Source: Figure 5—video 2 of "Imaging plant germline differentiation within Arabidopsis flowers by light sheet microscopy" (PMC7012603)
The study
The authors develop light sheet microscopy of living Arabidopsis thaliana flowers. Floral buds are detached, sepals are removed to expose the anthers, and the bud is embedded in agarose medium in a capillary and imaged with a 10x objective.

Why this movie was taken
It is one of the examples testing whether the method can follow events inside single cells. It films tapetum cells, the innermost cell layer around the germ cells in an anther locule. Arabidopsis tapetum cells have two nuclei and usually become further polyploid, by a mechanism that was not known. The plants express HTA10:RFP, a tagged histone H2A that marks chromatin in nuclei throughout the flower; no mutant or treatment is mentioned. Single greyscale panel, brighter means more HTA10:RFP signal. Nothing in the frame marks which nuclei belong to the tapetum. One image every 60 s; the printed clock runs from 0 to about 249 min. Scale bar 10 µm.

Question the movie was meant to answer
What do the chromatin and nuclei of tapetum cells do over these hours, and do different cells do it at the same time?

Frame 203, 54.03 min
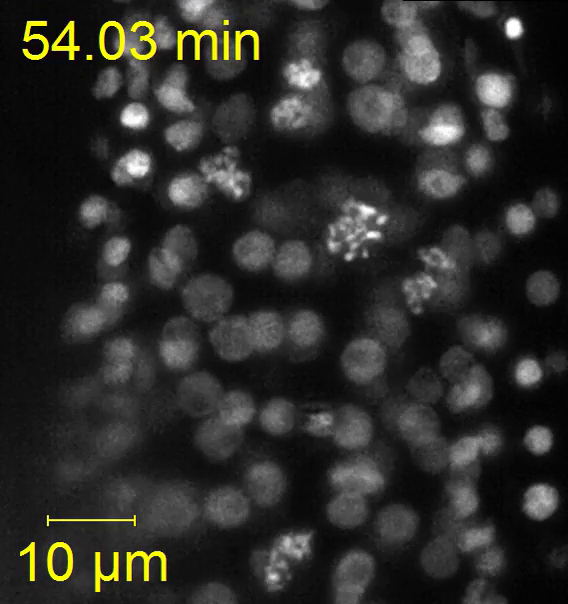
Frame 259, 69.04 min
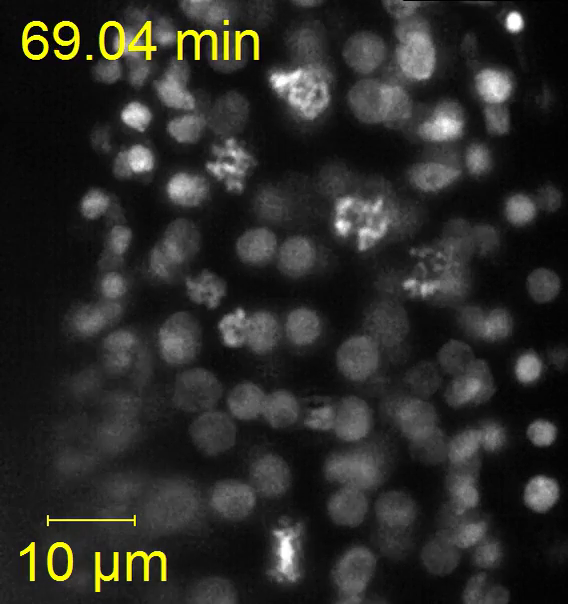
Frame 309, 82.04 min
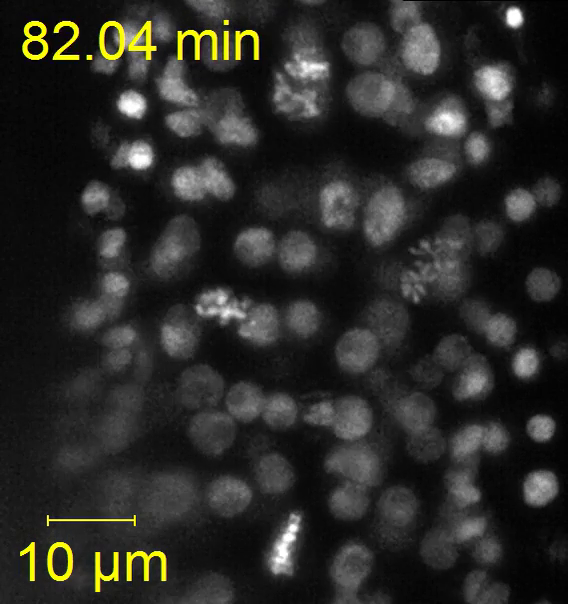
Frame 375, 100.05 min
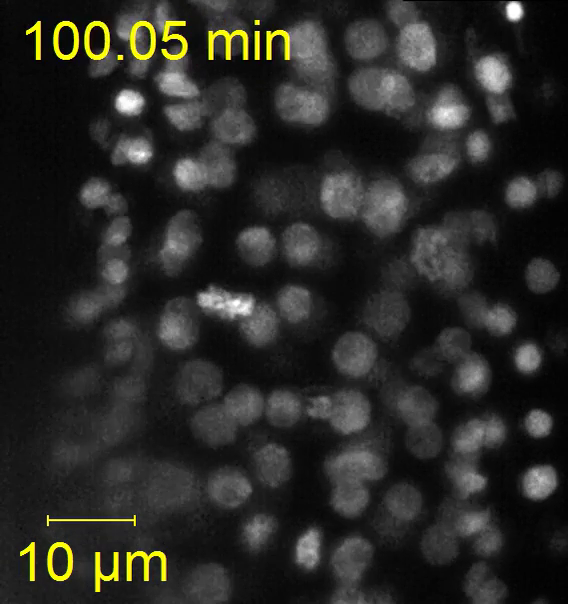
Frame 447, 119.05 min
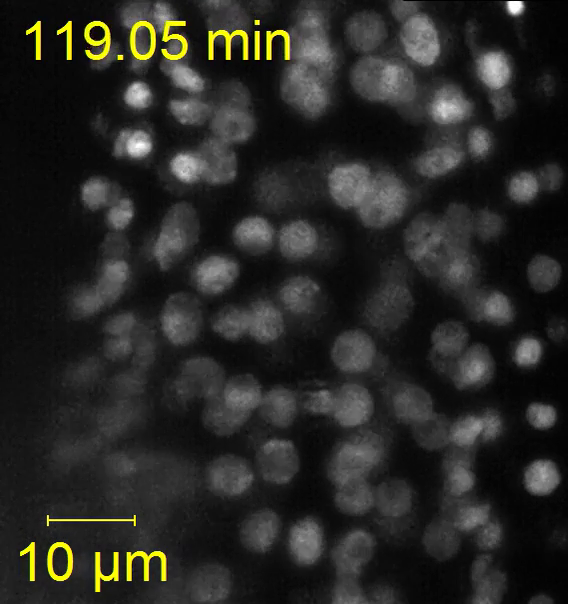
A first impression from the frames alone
One cell stays condensed without a visible plate or anaphase, then becomes a large lobed chromatin mass. Seen: its chromosomes stay scattered from about 51 to 92 min, lose their distinct outlines by 99 min, and leave a broad lobed, mottled mass that persists to the end. No two-group stage is visible, unlike in seven other cells. Inference: mitotic slippage could produce one restitution nucleus or several micronuclei, giving a second route to polyploidy. Segregation along the viewing axis, or overlap with nuclei already beside it at 0 min, could look similar.

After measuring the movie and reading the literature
Apparent failed nuclear division is probably viewed obliquely
One of eight dividing anther-lining cells never showed two sharp chromosome groups; an ordinary division tilted into the depth of the image is the likeliest reason, but this flattened movie cannot rule out that the division failed.

The deciding test, counting daughters in the original z-stack at 92-106 min, cannot be run here: the movie is a projection of part of the depth. A substitute test went against my earlier reading. In seven of seven other dividing cells the chromatin spreads as the groups part; in this cell its spread falls from 23.7 to 18.3 pixels and barely recovers.

Tapetum cells of Arabidopsis have two nuclei. The source paper reports that both enter mitosis together, share one plate and give two nuclei with doubled sets. The first reader found a cell that seemed not to separate its chromosomes and suggested slippage.

The cell is real. Two nuclei condense at about 48 min, mix, blur at about 97 min, and leave a lobed mottled cluster to the end. Two sharp groups are visible in seven of seven other cells and not in this one. That part of the observation stands.

Parts of it do not. The chromosomes are not merely scattered: from frames 309 to 339 they form a steady tilted band. Two lobes do emerge, from about 101 min, 40 to 43 pixels apart by frames 391 to 409, and an all-angle scan finds no comparable valley along that direction beforehand. The condensed time, 49 min, lies within 32 to 54 min for six other cells. And the lobed end state is shared by one of seven cells that clearly divided, the centre cell.

These facts fit a division tilted into depth, in which one group leaves focus and about a third of the sharp chromatin area disappears within two minutes. They do not prove it. The lobes resolve only after the rods blur. The right lobe lies where a diffuse nucleus was already recorded at frame 1, and its later brightening is not clean: similar values occur at frames 1 and 353. A normal duration argues only against a slippage that follows a long delay (inference).

I put tilted ordinary mitosis at about 70%, failed anaphase at about 17%, and purely axial division at about 10%. Seen: timing, band, loss of sharp area, late lobes. Untested: spindle direction, daughter number, DNA content. The paper's Figure 5B shows one cell dividing in view, apparently the bottom cell here; neither supplement describes an exception. Three other movies gave no recognisable tapetum mitosis. One cell in eight, in a projection, is not evidence for a second route to polyploidy.

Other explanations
1. Failed anaphase or slippage into one restitution or micronucleated mass, about 17%. For: 0 sharp group pairs against 7 of 7; chromatin contracts instead of spreading; several local maxima afterwards. Against: no prolonged condensation, which argues only against a checkpoint-delayed form; two lobes later.
2. Anaphase almost purely along the viewing axis, with the lower-right lobe being only the old nucleus, about 10%. For: old nucleus at the same place at frame 1; contraction without lateral separation. Against: tilted band suggests an oblique plate; local valley appears only after mitosis.
3. Unequal or multipolar segregation, about 3%. For: three or more maxima at frames 373-409. Against: texture alone gives maxima.
Repeated frames, drift and bleaching do not create the event.

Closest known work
PMC7012603 (opened): nearest; same movie and process, tapetum restitution mitosis ending in two polyploid nuclei. Left over: one cell of eight whose anaphase is not visible, which it does not discuss in the passages read; nothing established as new.
PMC7902515 (opened at keyword passages): tapetum the only binucleate anther layer by DAPI and H2B:VENUS; no mitotic outcome in those passages.
PMC10952600 and PMC12510322 (abstract openings only, not opened): barley mutants with delayed or absent tapetum endomitosis; no live chromosome tracking in what was shown.
Oksala and Therman 1977 and Weiss 2001: known only as cited by the source paper, not read. The slippage search returned mostly animal-cell papers (openings only).

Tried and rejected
Compaction as positive evidence for anaphase: withdrawn, because the seven control cells spread at anaphase and do not contract. Integrated HTA10:RFP as DNA content: rejected, partial projection and overlapping nucleus. Lower-right brightening as proof of a daughter: weakened by high values at frames 1 and 353 and an old peak there. Drift-corrected disc after frame 793: lost the spot, not used. Profile axis was chosen after seeing the lobes, so all angles were scanned. Tapetum mitoses in three other movies: none recognised; one mottled nucleus in Fig 7-video 1 showed no resolved chromosomes.

